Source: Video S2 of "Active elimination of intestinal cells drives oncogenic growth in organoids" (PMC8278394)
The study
The authors grow organoids from normal (wild-type) mouse small intestine and from mouse intestinal cancer, separately or mixed together in the same organoid, and ask whether and how the two cell populations influence each other.

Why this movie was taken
It shows the pure cancer condition, filmed for comparison with pure wild-type and mixed organoids. The cancer cells come from the small intestine of Villin-CreERT2 Apc fl/fl Kras G12D/WT Trp53 fl/R172H mice. Their nuclei are marked by the histone reporter H2B-Cerulean3, which is used to track cell number; the nuclear signal shown in green is most likely this reporter (the cells are also labelled with Dendra2). No wild-type cells are added and no drug treatment is mentioned. Organoids grow in a drop of basement membrane extract. Single panel, 3D reconstruction of confocal live imaging. The printed clock runs from 0 to 55 h over 56 frames, so about 1 h per frame. Scale bar probably 50 µm (given for the matching figure, not for the video itself).

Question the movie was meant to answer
How do cancer organoids and the number of their cells behave over time when cultured without wild-type cells?

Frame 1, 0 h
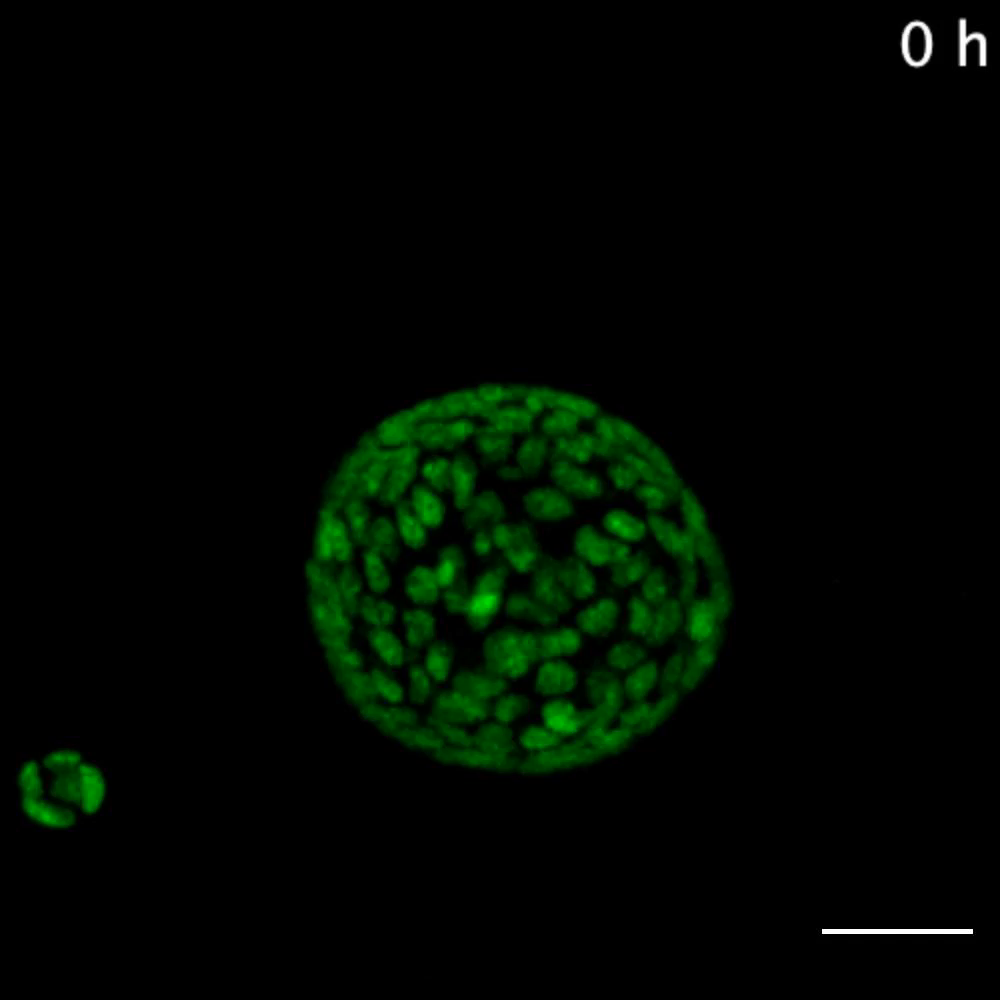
The cancer cells have organised themselves into a closed epithelial cyst, a single cell layer probably wrapped around a fluid-filled lumen. The H2B reporter shows only their chromatin: oval, spaced nuclei over the face of the cyst, and nuclei that look thin and flattened where the wall is seen edge-on, as expected of a stretched sheet. The lumen and cell borders are unlabelled. If the bar is 50 µm, this cyst is roughly 140 µm across; beside it, a separate cyst of about five visible nuclei forms a ring under 30 µm wide.

In wild-type small-intestinal organoids, Wnt signalling confines stem-cell division to budding crypts, and differentiated cells are shed into the lumen. Here, Apc loss should keep β-catenin signalling on without that niche, Kras G12D should add growth signalling, and mutant p53 should weaken arrest and death after damage. The smooth outline without buds fits this loss of crypt patterning.

A few brighter nuclei may hold condensed chromatin, from division or death, or simply more reporter; one time point cannot tell. With no wild-type neighbours, the movie will show how the cancer population behaves by itself: whether nuclei accumulate, and whether the cyst expands with them or mainly by lumen swelling.

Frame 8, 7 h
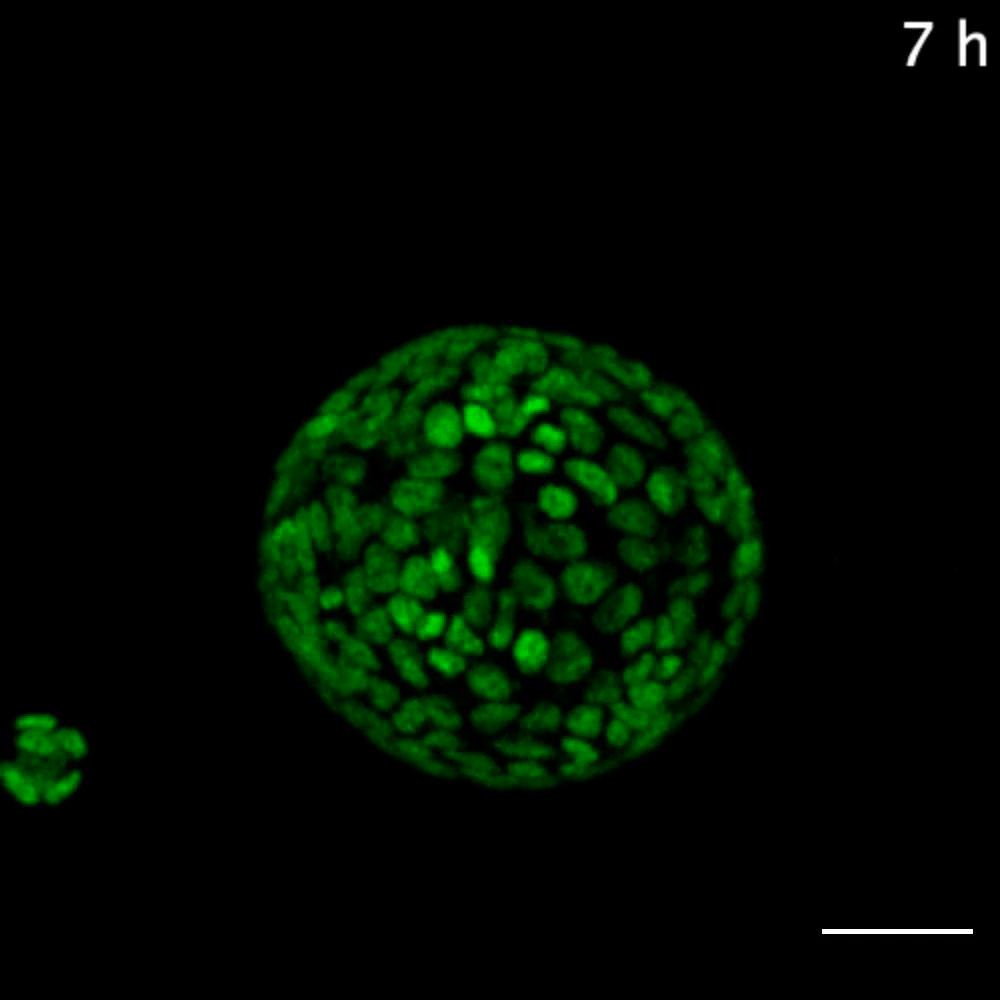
The cancer cells are dividing while their cyst inflates. Over 7 h its width rises steadily from about 140 to 165 µm, if the bar is 50 µm, which gives roughly 40% more surface. Stretching alone should spread the nuclei apart, but they stay about as closely spaced, so new cells probably help cover the added area. Fluid secretion into the unlabelled lumen probably fills the larger interior.

H2B shows repeated mitosis: parallel chromatin bars typical of anaphase at 2 h, dense plates at 4–5 h, and several condensed figures scattered over the wall at 6 h. By 7 h, small, bright, compact nuclei lie near some of these sites, probably daughters that have not fully decondensed, although hourly sampling cannot prove each lineage. Some irregular clumps could instead be dying cells. The scattered divisions and still-smooth outline fit growth without a crypt niche.

The small cyst rearranges its nuclei but hardly enlarges; a division there is possible but unconfirmed.

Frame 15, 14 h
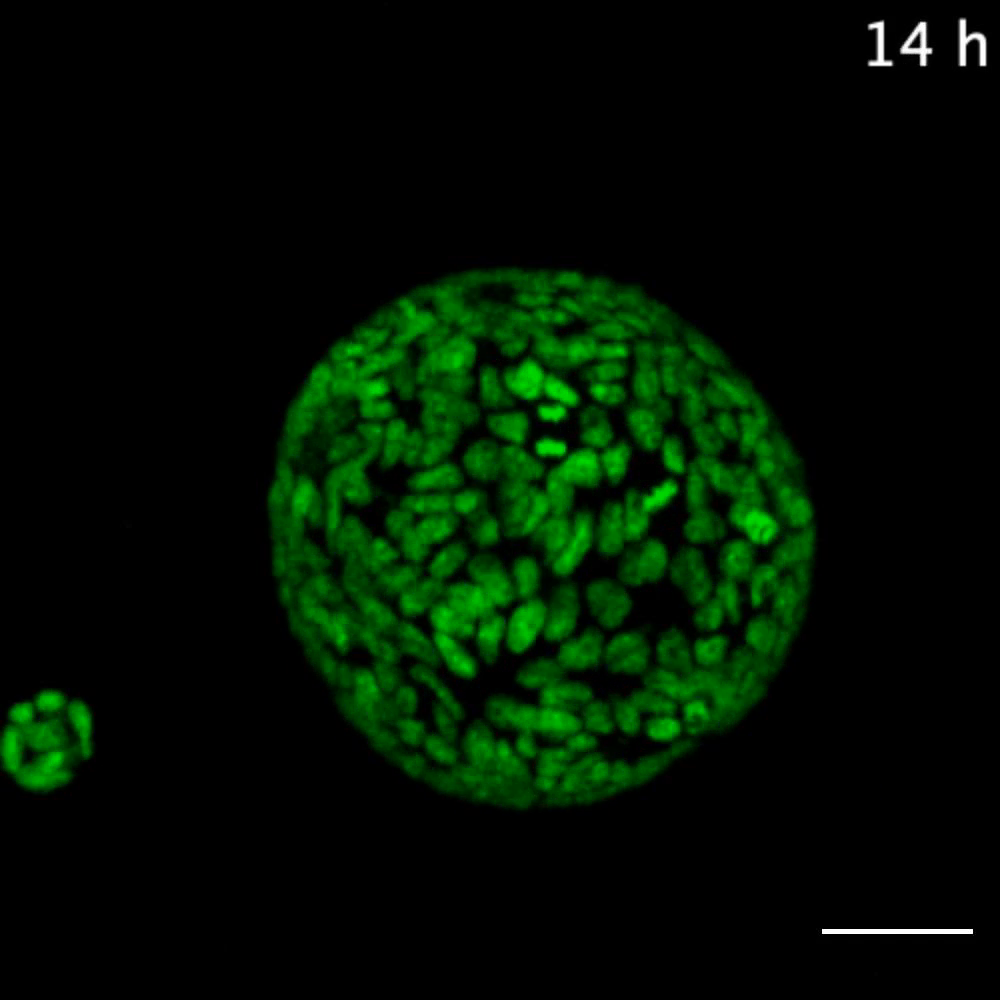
The cancer cells are now adding nuclei faster than their cyst gains surface, so the epithelium becomes more crowded. If the bar is 50 µm, mean diameter rises steadily from about 160 to 180 µm, roughly 27% more surface. The nuclei nevertheless look smaller, more elongated and more tightly packed by 13–14 h, so lumen swelling alone cannot explain this growth. Cells are probably becoming narrower as they share the wall.

Mitosis continues throughout: a metaphase-like plate at 8 h, several condensed bars at 10–13 h, and at 14 h two parallel chromatin bars about 12 µm apart, typical of late anaphase. This pair separates along the sheet, which would keep both daughters in the wall. No burst of fragmented chromatin appears, so loss seems to lag behind division, although cells shed into the lumen could be missed.

The small cyst shows about eight nuclei around a clearer centre, versus five or six at 7 h, suggesting division there, though reorientation could also expose hidden nuclei.

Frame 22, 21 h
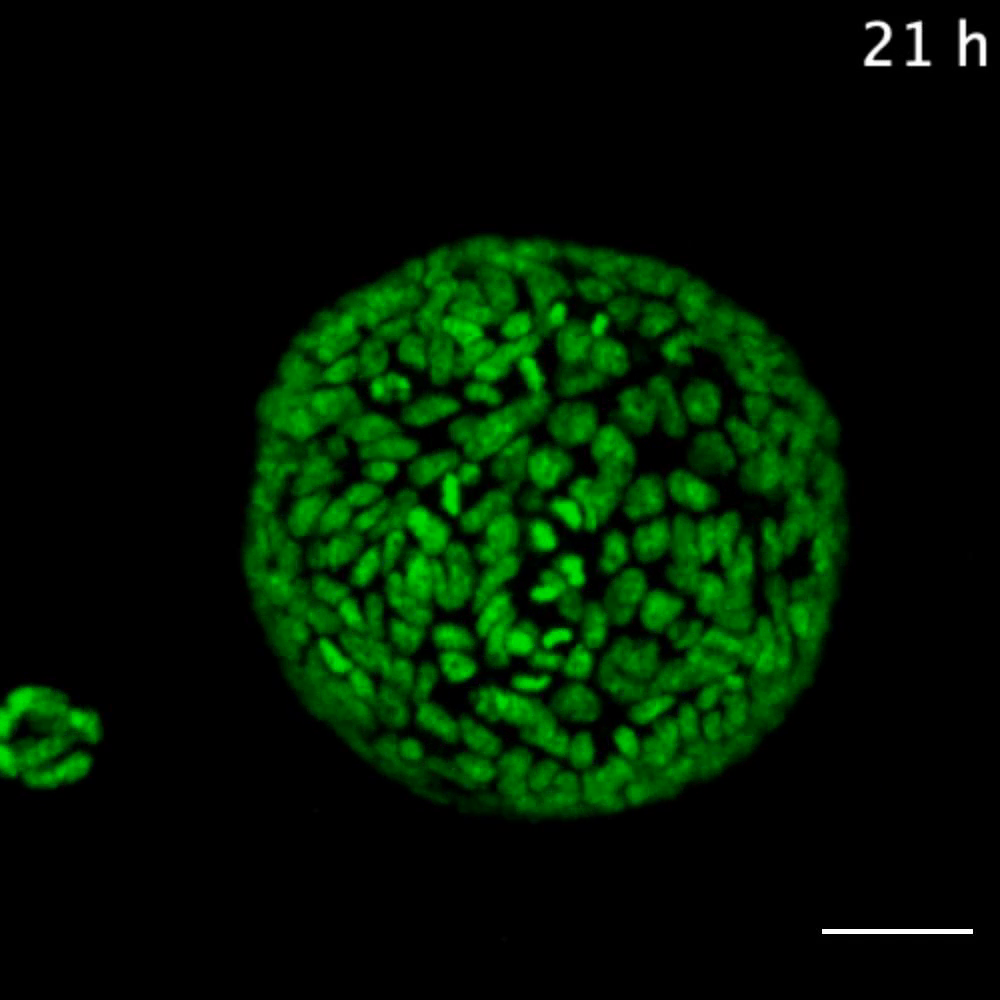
The cancer cells in both cysts are dividing, and the large one keeps expanding at a slightly lower relative rate. If the bar is 50 µm, mean diameter rises from about 180 to 199 µm, roughly 22% more surface, against 27% in the previous interval. Nuclei on the facing wall stay about as closely packed, so division at least keeps pace with the new area. Nuclei along the edge-on wall still lie mostly flat; at most they are slightly less stretched than at 14 h, so any change in cell height is not yet clear.

Mitosis looks uneven from hour to hour: few clear figures at 16 h, several condensed bars at 18–19 h, compact pairs at 20 h. At 21 h, plates, a ring-like prometaphase or end-on metaphase, and several paired chromatin masses, some about 15 µm apart, coexist. Their clustering could be chance or related cells cycling together. No wave of fragmented nuclei is evident.

The small cyst gives its clearest sign of division: at 17 h one cell holds a straight, dense chromatin bar about 14 µm long, set apart from the duller rim nuclei, as expected of a metaphase plate seen edge-on. This supports the earlier suggestion that its nuclei increase by division. It enlarges only slightly, to about 35–38 µm tall.

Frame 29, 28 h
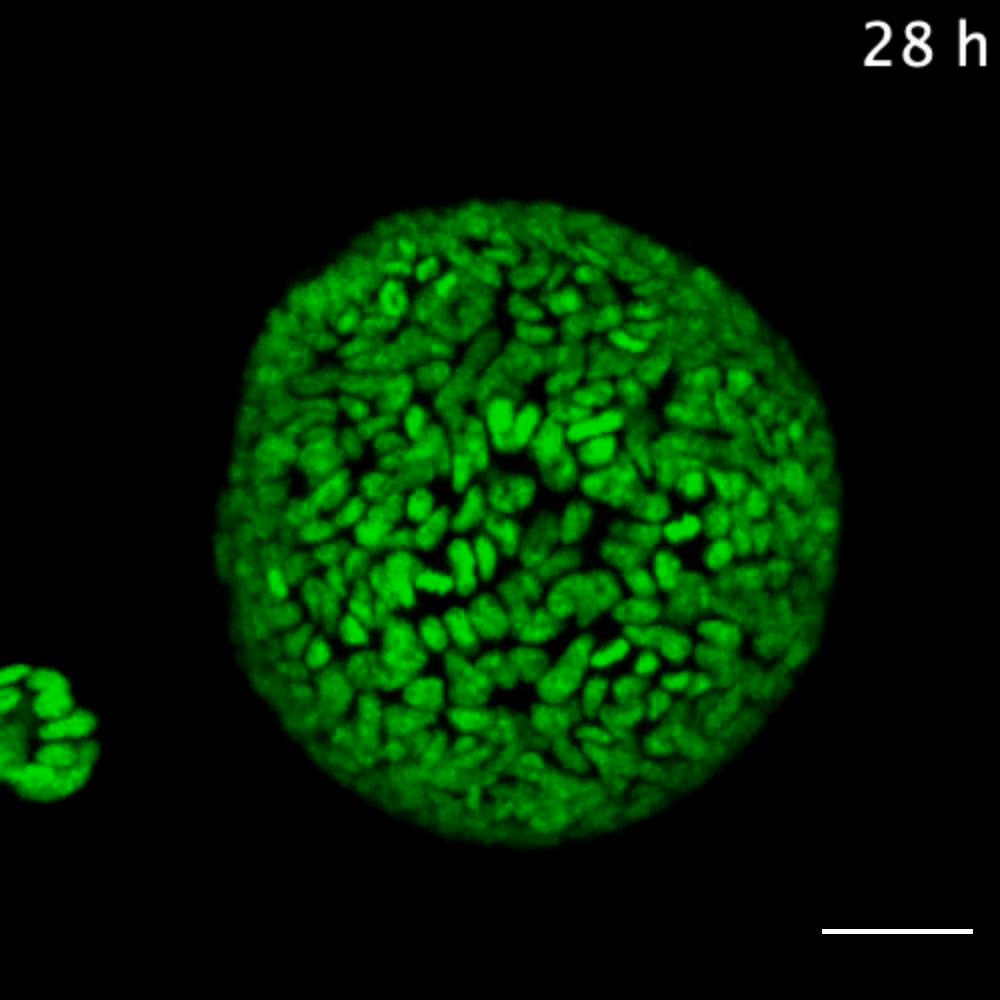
The cancer cells are still dividing and packing more closely as their cyst enlarges. If the bar is 50 µm, mean diameter rises gradually from about 199 to 211 µm. This adds only about 13% more surface, the smallest relative gain so far, yet the density of nuclei on the facing wall rises by about 15% and the broad gaps seen at 21 h have mostly narrowed. Cell addition therefore again outpaces surface growth, probably leaving each cell a smaller share of the wall. Edge-on nuclei now clearly lose their flattened, wall-parallel shape from about 23 h, so the sheet is probably becoming taller instead of being stretched thin.

Dense plates at 22–23 h, paired bars 16 and 11 µm apart at 26 and 27 h (likely anaphase or telophase), and close pairs at 28 h show division continuing despite crowding. Loss still appears minor: no wave of fragmented chromatin is visible. The H2B signal per nucleus has also nearly doubled since 0 h, perhaps because reporter accumulates or smaller nuclei concentrate their chromatin.

The small cyst grows from about 35 to 47 µm tall with more nuclei, many pointing inward around its central space. This fits the division seen there at 17 h, although part of it lies outside the field.

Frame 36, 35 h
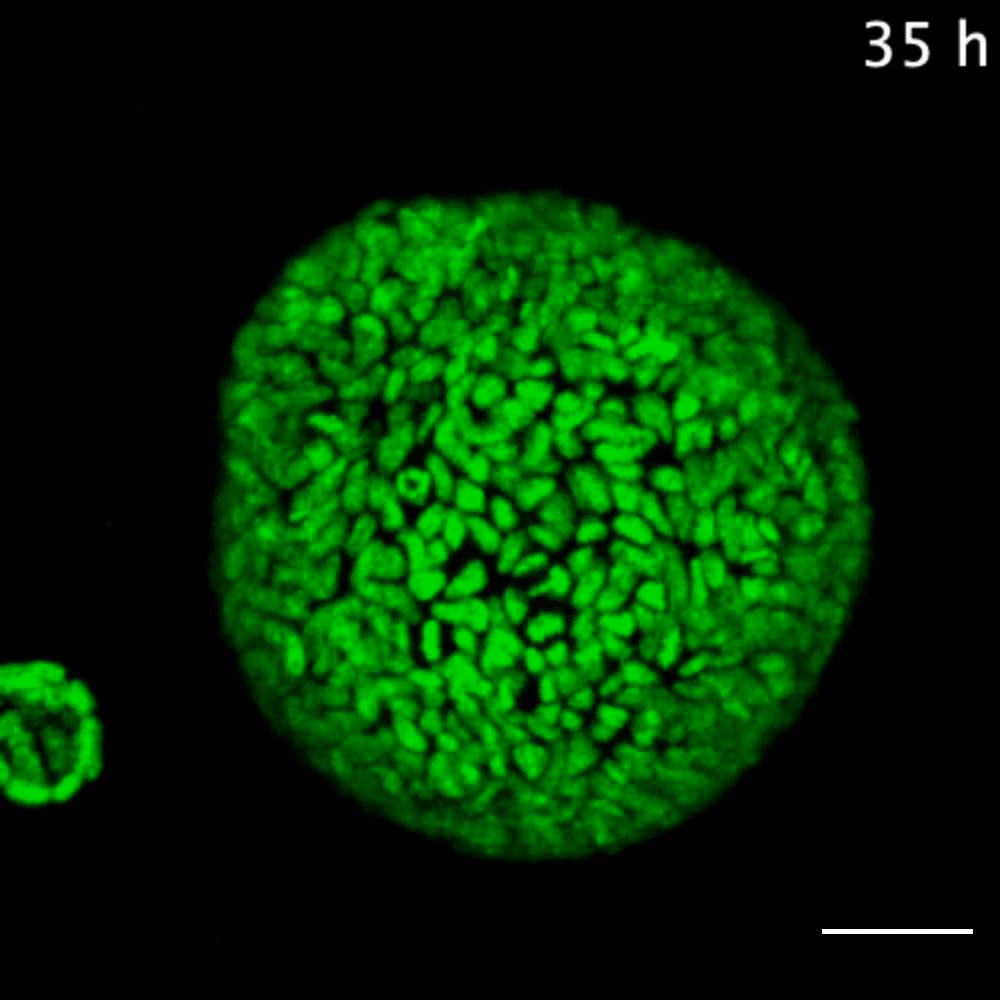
The cancer cells keep dividing while expansion of their cyst slows further. If the bar is 50 µm, mean diameter rises from about 211 to 221 µm, roughly 9–10% more surface against 13% before. Over the same hours the density of nuclei on the facing wall rises by about a quarter, the sharpest crowding step so far. Cell number therefore keeps climbing, and it is the added area that lags. Lumen filling may be slowing, or the surrounding matrix resisting; H2B cannot distinguish these.

Chromatin plates separate about 12 µm apart at 29 h (anaphase), several dense bars lie close together at 30 h, clear figures are fewer at 32–33 h, then plates reappear at several sites at 34 h. The hollow ring at 35 h is probably an end-on metaphase or prometaphase. No wave of fragmentation appears. The outline becomes slightly angular, perhaps from uneven wall growth, but forms no crypt-like bud.

In the small cyst, a dense, straight chromatin bar stands across the wall at 30 h, very probably another metaphase plate. Rim nuclei then shift from pointing inward to lying flat along a thinner wall by 34–35 h, while visible height increases only slightly, to about 50 µm. Its lumen is probably inflating and stretching the cells, though rotation could contribute and part remains outside the field.

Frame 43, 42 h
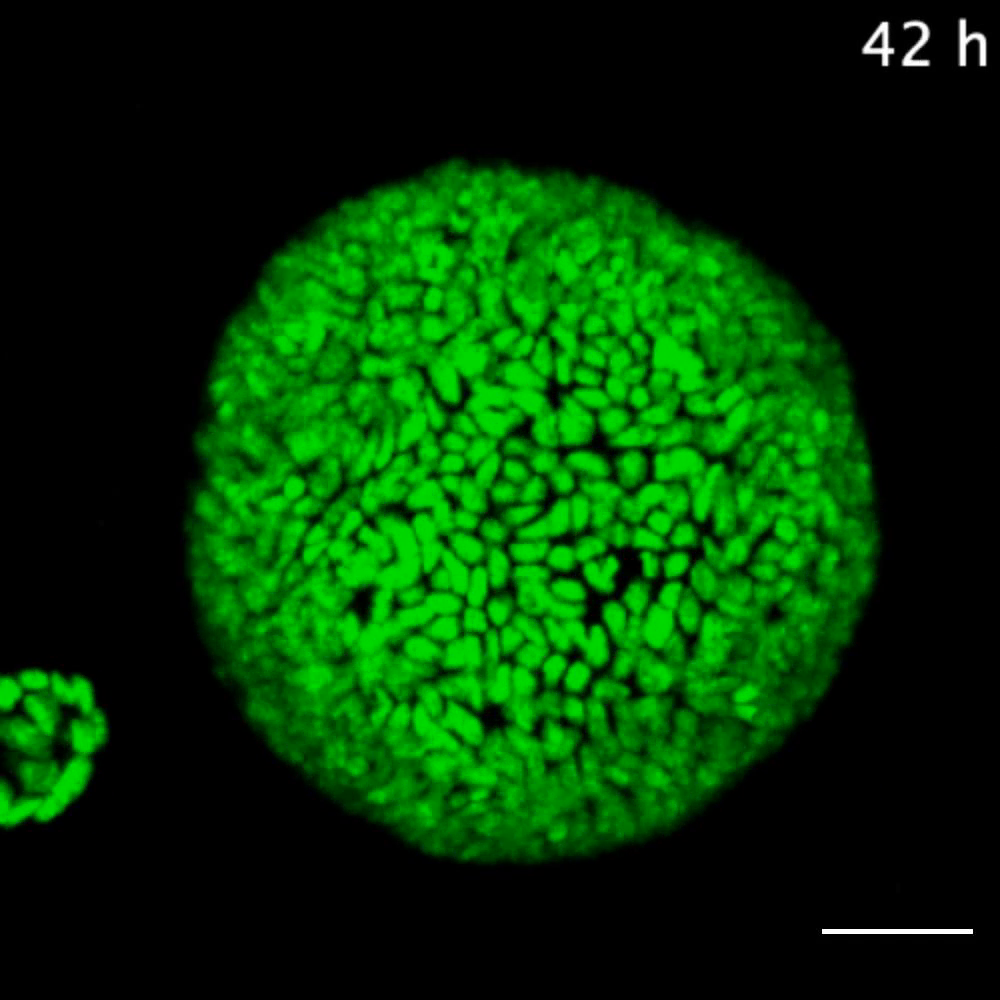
The cancer cells keep multiplying, and crowding has not stopped their cyst from expanding. If the bar is 50 µm, mean diameter climbs steadily from about 221 to 232 µm, roughly 9–10% more surface, so the slowdown noted at 35 h has neither deepened nor lifted. The density of nuclei on the facing wall rises by about another 10%, so the wall still gains cells faster than area.

Mitosis is clearest at 38 h, when two chromatin bars about 12 µm apart sit in a nucleus-free clearing, probably an anaphase cell rounded up among its neighbours. A condensed figure beside a similar gap at 40 h, and irregular chromatin by another at 42 h, are probably further divisions. A patchy, ring-like figure at 41 h could be mitotic or dying, but fragmentation does not spread. Interphase nuclei are now so bright that about half their area reaches the display limit, so condensed chromatin no longer stands out and fewer visible figures need not mean less division. The angular outline rounds off again, arguing against budding.

The small cyst grows from about 50 to 54 µm tall. Its rim nuclei look rounder and closely packed at 40–41 h but several lie flat along the wall again at 42 h, so wall shape seems to fluctuate, or the cyst turns, and no lasting relief of stretching can be claimed.

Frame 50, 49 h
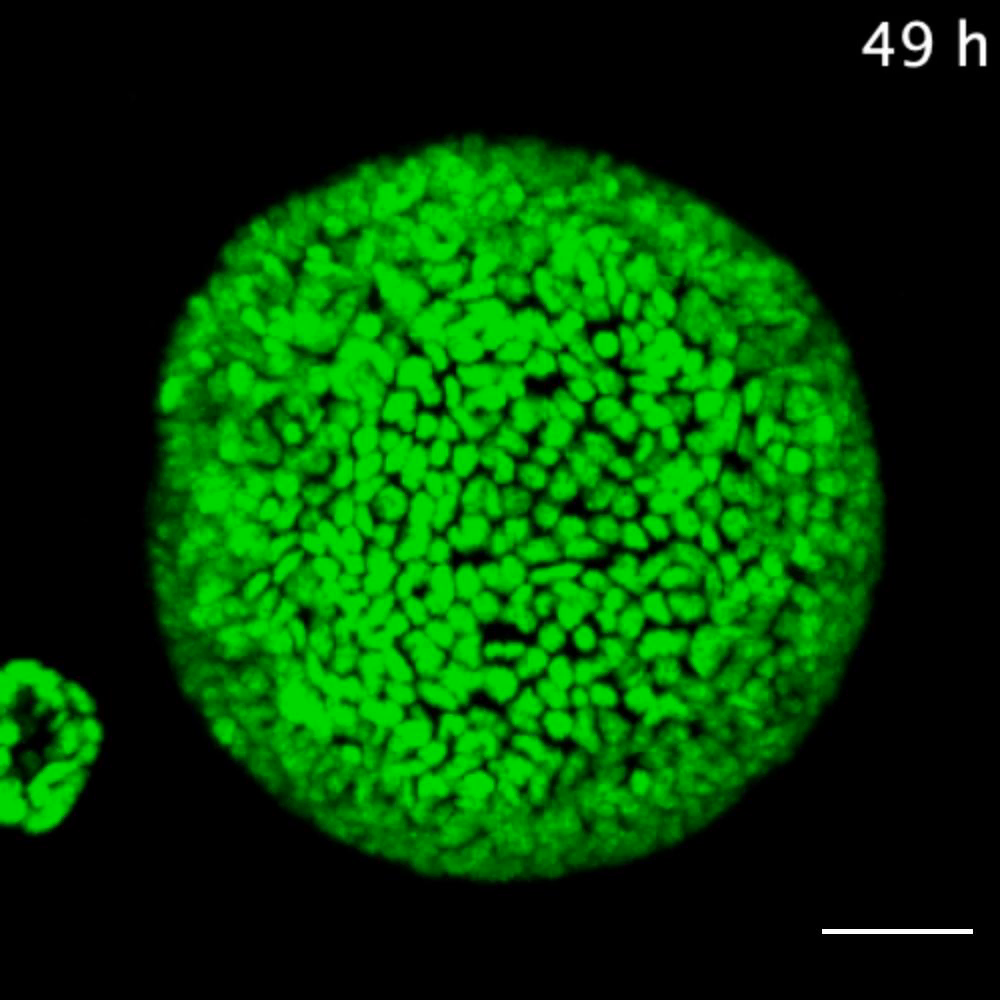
The cancer population is still expanding after two days, with no sign of reaching a plateau. If the bar is 50 µm, mean cyst diameter rises steadily from about 232 to 248 µm. The roughly 15% gain in surface clearly exceeds the previous 9–10%, weakening the 35 h suggestion that filling or matrix resistance was progressively limiting growth. Density on the facing wall rises only slightly, so area is now nearly keeping up with new cells instead of falling behind. Since 0 h, surface has grown about 3.4-fold while nuclear density on the face has about doubled, implying a roughly six- to sevenfold rise in cell number if the face represents the whole wall.

Many facing nuclei become rounder, probably because crowded cells are now tall and seen end-on. At 49 h, a thin chromatin bar in a nucleus-free clearing is probably a mitotic plate. No wave of fragmentation appears, although the nuclei are bright enough to hide condensed fragments, and no crypt-like bud persists.

The small cyst grows from about 54 to 60 µm tall and bulges transiently to one side at 47–48 h. A clearer central space by 49 h suggests an open lumen, though tilt could contribute.

